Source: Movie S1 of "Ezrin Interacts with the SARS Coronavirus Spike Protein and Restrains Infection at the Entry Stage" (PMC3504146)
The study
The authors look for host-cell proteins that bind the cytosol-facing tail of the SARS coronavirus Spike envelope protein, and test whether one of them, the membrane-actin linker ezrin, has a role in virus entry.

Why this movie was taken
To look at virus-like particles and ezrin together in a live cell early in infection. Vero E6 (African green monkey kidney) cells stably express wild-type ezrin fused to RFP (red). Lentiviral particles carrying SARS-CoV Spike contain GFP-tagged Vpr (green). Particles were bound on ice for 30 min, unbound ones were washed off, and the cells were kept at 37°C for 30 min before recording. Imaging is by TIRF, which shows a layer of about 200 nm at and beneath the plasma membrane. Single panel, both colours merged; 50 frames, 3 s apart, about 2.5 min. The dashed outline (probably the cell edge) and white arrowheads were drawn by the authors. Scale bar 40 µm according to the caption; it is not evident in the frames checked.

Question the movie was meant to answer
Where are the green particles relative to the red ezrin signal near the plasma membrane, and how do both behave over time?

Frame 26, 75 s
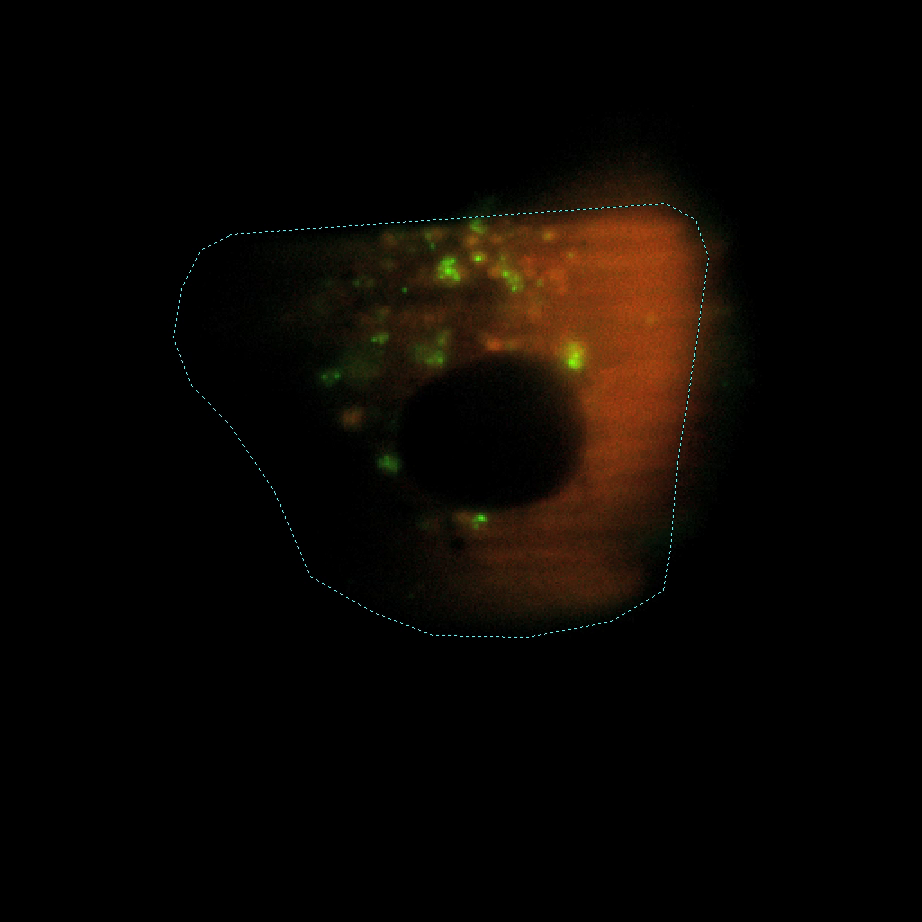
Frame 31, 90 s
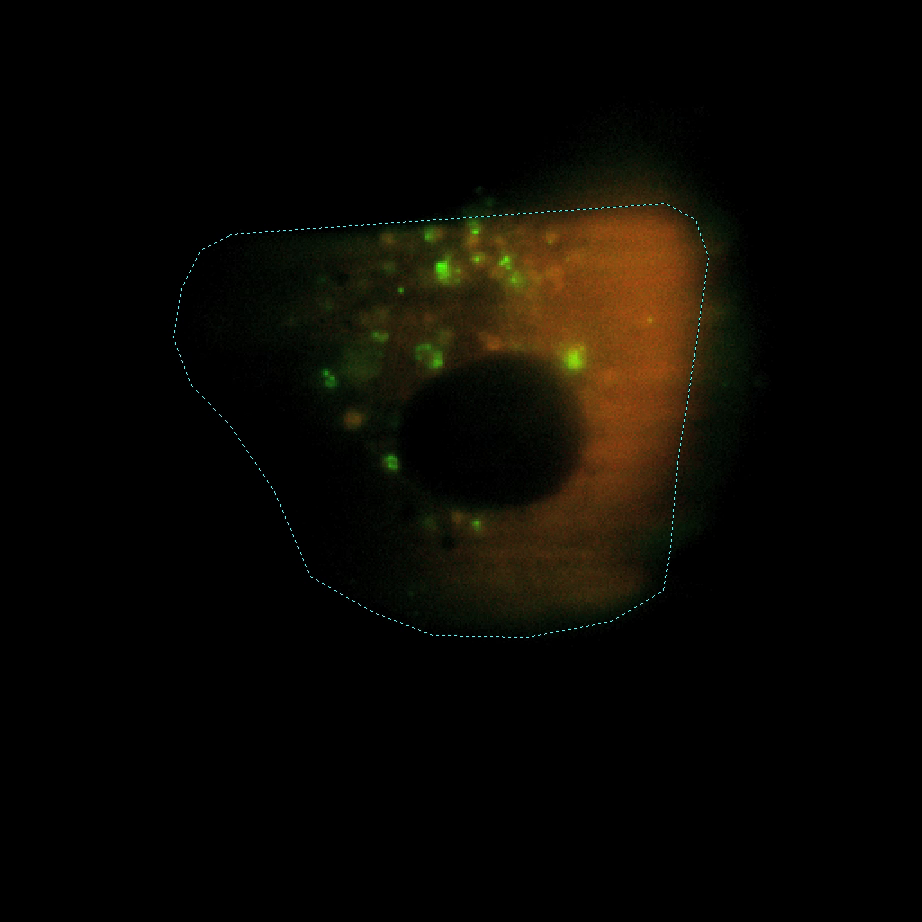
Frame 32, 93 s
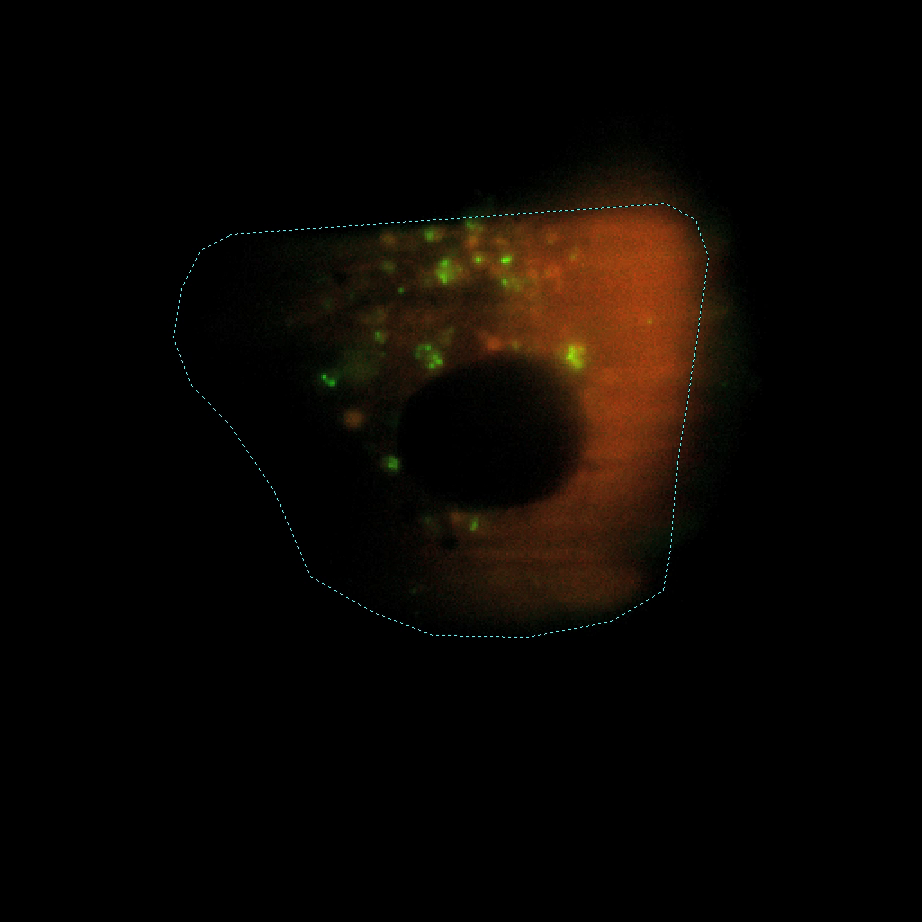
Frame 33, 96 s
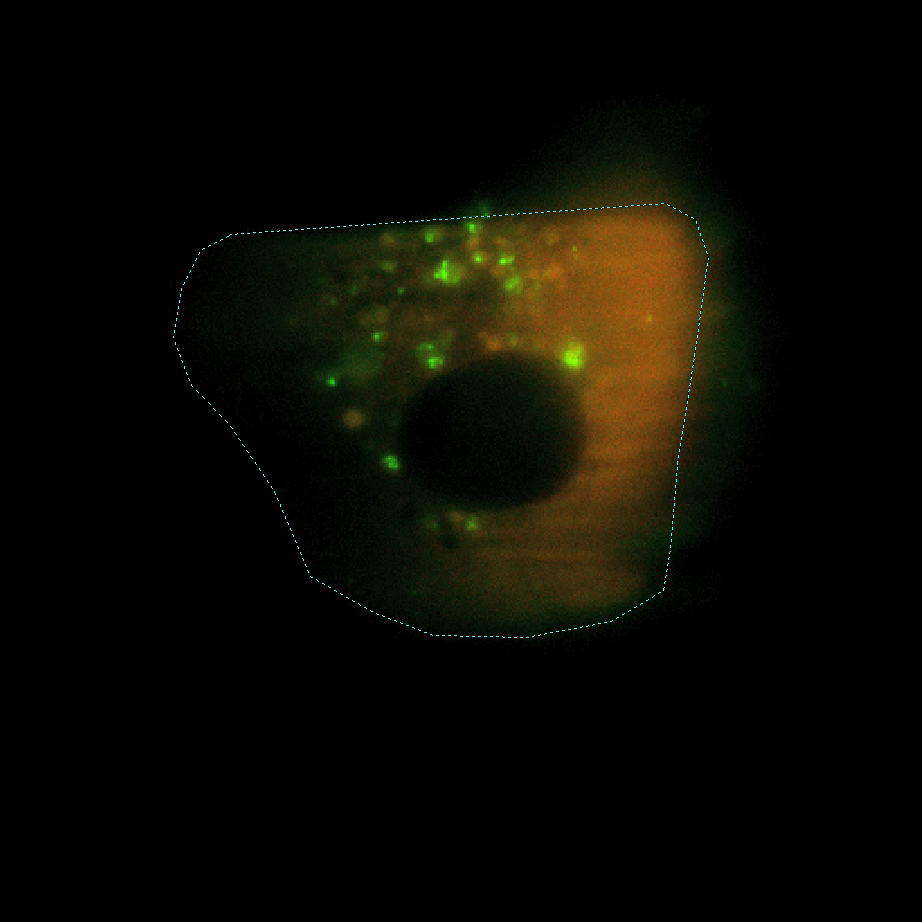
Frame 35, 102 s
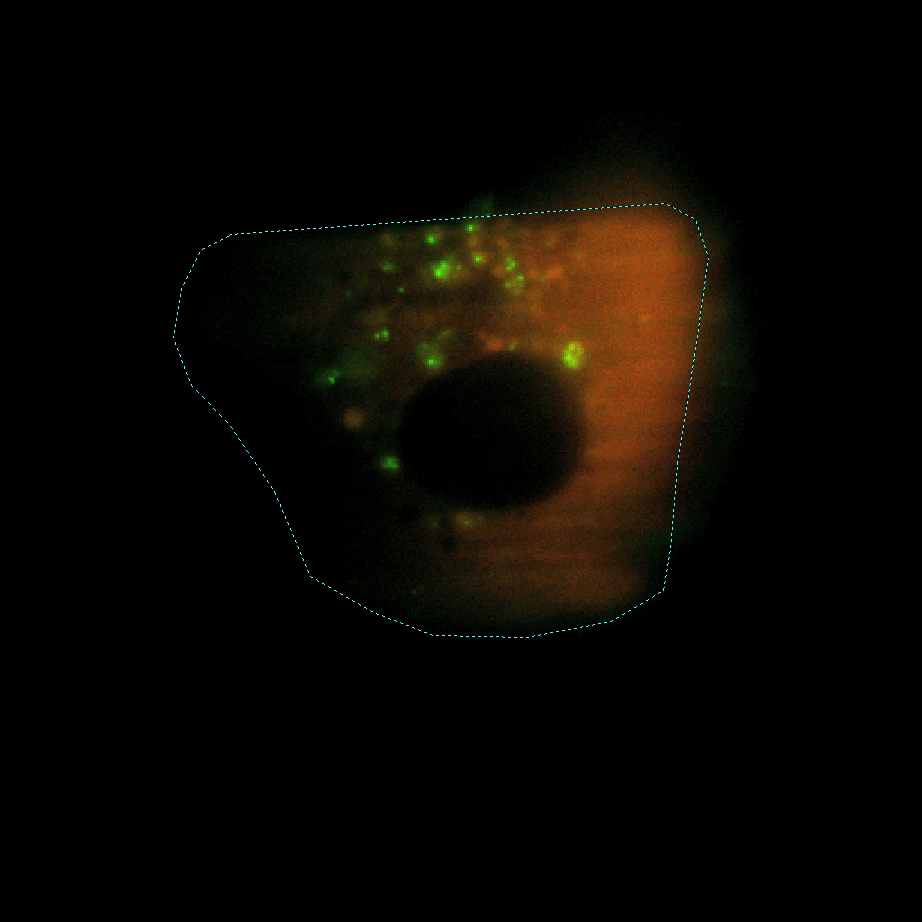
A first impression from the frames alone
An ezrin body carrying a Vpr core at its edge drifts slowly into the ezrin sheet. Frames: from about 60 s a rounded ezrin body and its Vpr-GFP core shift together while the oval and neighbouring Vpr groups stay put. The body is dim at about 99-117 s, then clearer farther in, with two Vpr puncta on broader ezrin. Knowledge: particle-borne Spike's tail can meet cytosolic ezrin only after fusion, so shared movement does not require Spike-ezrin binding. Inference: an endosome may carry ezrin on its cytosolic face and be moved by cortical actin. The slow, uneven pace does not look like a sustained microtubule motor run.

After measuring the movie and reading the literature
A virus-carrying vesicle creeps through the cell
In one cell, one rounded red (ezrin-tagged) body and the green virus-core spots attached to it move together by about twice the body's width in 84 seconds, while most nearby bodies barely move, which is what an ordinary virus-containing endosome would do.

The tests that would identify this body (endosome, lysosome, membrane and actin markers, drugs, Spike-less particles) do not exist in this paper's movies. What follows concerns one body in one cell.

The first reader saw an ezrin body with a Vpr core drifting slowly from about 60 s. The movement is real. Red and green, tracked separately, travel 31 and 29 px in 84 s after hovering for 20 frames. The nucleus moves no more than 0.1 px. Of 38 red bodies with consistent tracks, this is the largest mover; 27 move 6 px or less, 11 more.

Several details need narrowing. The neighbours are not all still. Red and green share the slow path but are not locked frame to frame: after removing the trend, correlation is 0.82 in y but 0.05 in x. Red is lost in single frames at about 111-120 s, though stacking along the green track recovers it above all 117 comparison tracks in the sheet. There is no fixed core: mostly one or two puncta change place around the red centre, and two were present from the first frame.

Leak does not make the body. Its red/green excess is 0.84-1.25, while the least red of 21 green spots give 0.10-0.20. Slow red and green brightness do rise and fall together (0.81), as a change of depth could cause.

The simplest reading is an endocytic compartment carrying particles. The paper already suggests that ezrin coats endosomes, perhaps not specifically for SARS particles. A lysosome with leftover RFP fits as well. Shared movement does not require Spike to bind ezrin. Tagged Vpr usually fades within minutes of fusion; here green dips and recovers, weakly favouring unfused particles.

The cortical-actin idea is untested. The sheet looks like unevenly lit cytosol: the nucleus is a clear dark hole and the paper calls GFP-ezrin wt cytosolic with occasional cortical enrichments. The printed 40 um bar cannot be right; a realistic nucleus gives about 20-45 nm/s (inference), a pace open to actin, opposed motors or active diffusion.

The passages read do not describe this travel, and Figure 4's crop leaves the body at its edge. Pseudoviruses moving with endosomes are known, as is ezrin on endosomes. What remains new is one example with ezrin as the travelling marker: modest interest.

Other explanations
1. Lysosome or autolysosome with cleaved RFP, or autofluorescence, holding delivered particles: about 30%, overlapping with the main reading (also a moving compartment). For: red tags can be cleaved and stay fluorescent in lysosomes; four of the measured spots have more red than green (ratio 1.66-2.49). Nothing specific against; needs a marker.
2. Spike-ezrin binding holds particle to body: about 4%. Needs an open fusion pore (paper). GFP-Vpr fades over minutes after fusion; here 10-frame means are 52, 25, 34, 22, 55, so it dips and recovers, with no net loss. Weak evidence: display gain and depth vary and the movie is short.
3. Two different red bodies before and after the dim period: about 7%. For: single-frame red lost in frames 38-41; forward-backward mismatch at frames 40-46. Against: continuous green; stacked red above 117 of 117 sheet tracks.
4. Chance neighbours, a particle passing by a red body: about 8%. For: step correlations near zero. Against: about 30 px shared path, mean separation 3.9 px.
5. Bleed-through or compression makes the body: about 2%. For: slow amplitude correlation 0.81. Against: leak floor 0.1-0.2 vs 0.84-1.25.
6. Stage drift: excluded.
Mechanism (actin/myosin, opposed microtubule motors, active diffusion, pushing by neighbours): cannot be separated at 3 s without drugs or markers.

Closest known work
Nearest, opened in part: PMC4065388. Single pseudoviruses move together with Rab5/Rab7 endosomes in live cells (co-trafficking defined as overlap plus at least 1 um travel). Same kind of event, with true endosome markers; differs in virus and has no ezrin. LEFT AS NEW: only that the marker travelling with the particles here is ezrin-RFP, in one body.
PMC3504146 (source, opened in part): same movie; association and possible endosome coating reported, travel not described.
PMC11820125 (opened in part): ezrin at endosomes in HeLa cells, EGFR trafficking; no virus.
PMC12302527 (opened in part): influenza on F-actin, about 0.006 um/s when trapped in ADD1-knockout cells, up to 0.15 um/s on escape; no ezrin.
PMC11359012 (opened in part): SARS-CoV-2 VLPs in Vero E6 at 10-20 nm/s after binding, then faster; no ezrin.
PMC10939199 (opened in part): early endosomes show active diffusion and some directed motion.
PMC4625717 (opened in part): tagged Vpr leaves cores over minutes after fusion.
PMC3931630 (opened in part): mCherry tag cleaved in lysosomes, fluorescence retained.
PMC3098849, PMC11815683: abstract openings only.

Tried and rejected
Stage drift (no more than 0.1 px). Pure bleed-through (leak floor 0.1-0.2 among 21 non-outline green spots vs 0.84-1.25). My first bleed bound, from a single cluster (0.35), replaced by the multi-spot floor. Sharp-band red/green ratio as a bleed test: uninformative. Body as the only mover: rejected, 10 other consistent tracks exceed 6 px. Tracks of about 35-37 px in other bodies: rejected as jumps, fail the forward-backward check. Red 'lost' in the dim period: narrowed; lost in single frames, detected when stacked. Rigid red-green locking: not supported (detrended x correlation 0.05). Green haze flicker as biology: not pursued; sheet green/red jumps 0.19-0.60 between frames and nuclear-area green follows (r = 0.87), so it looks like gain or display. Printed scale bar: rejected as impossible.

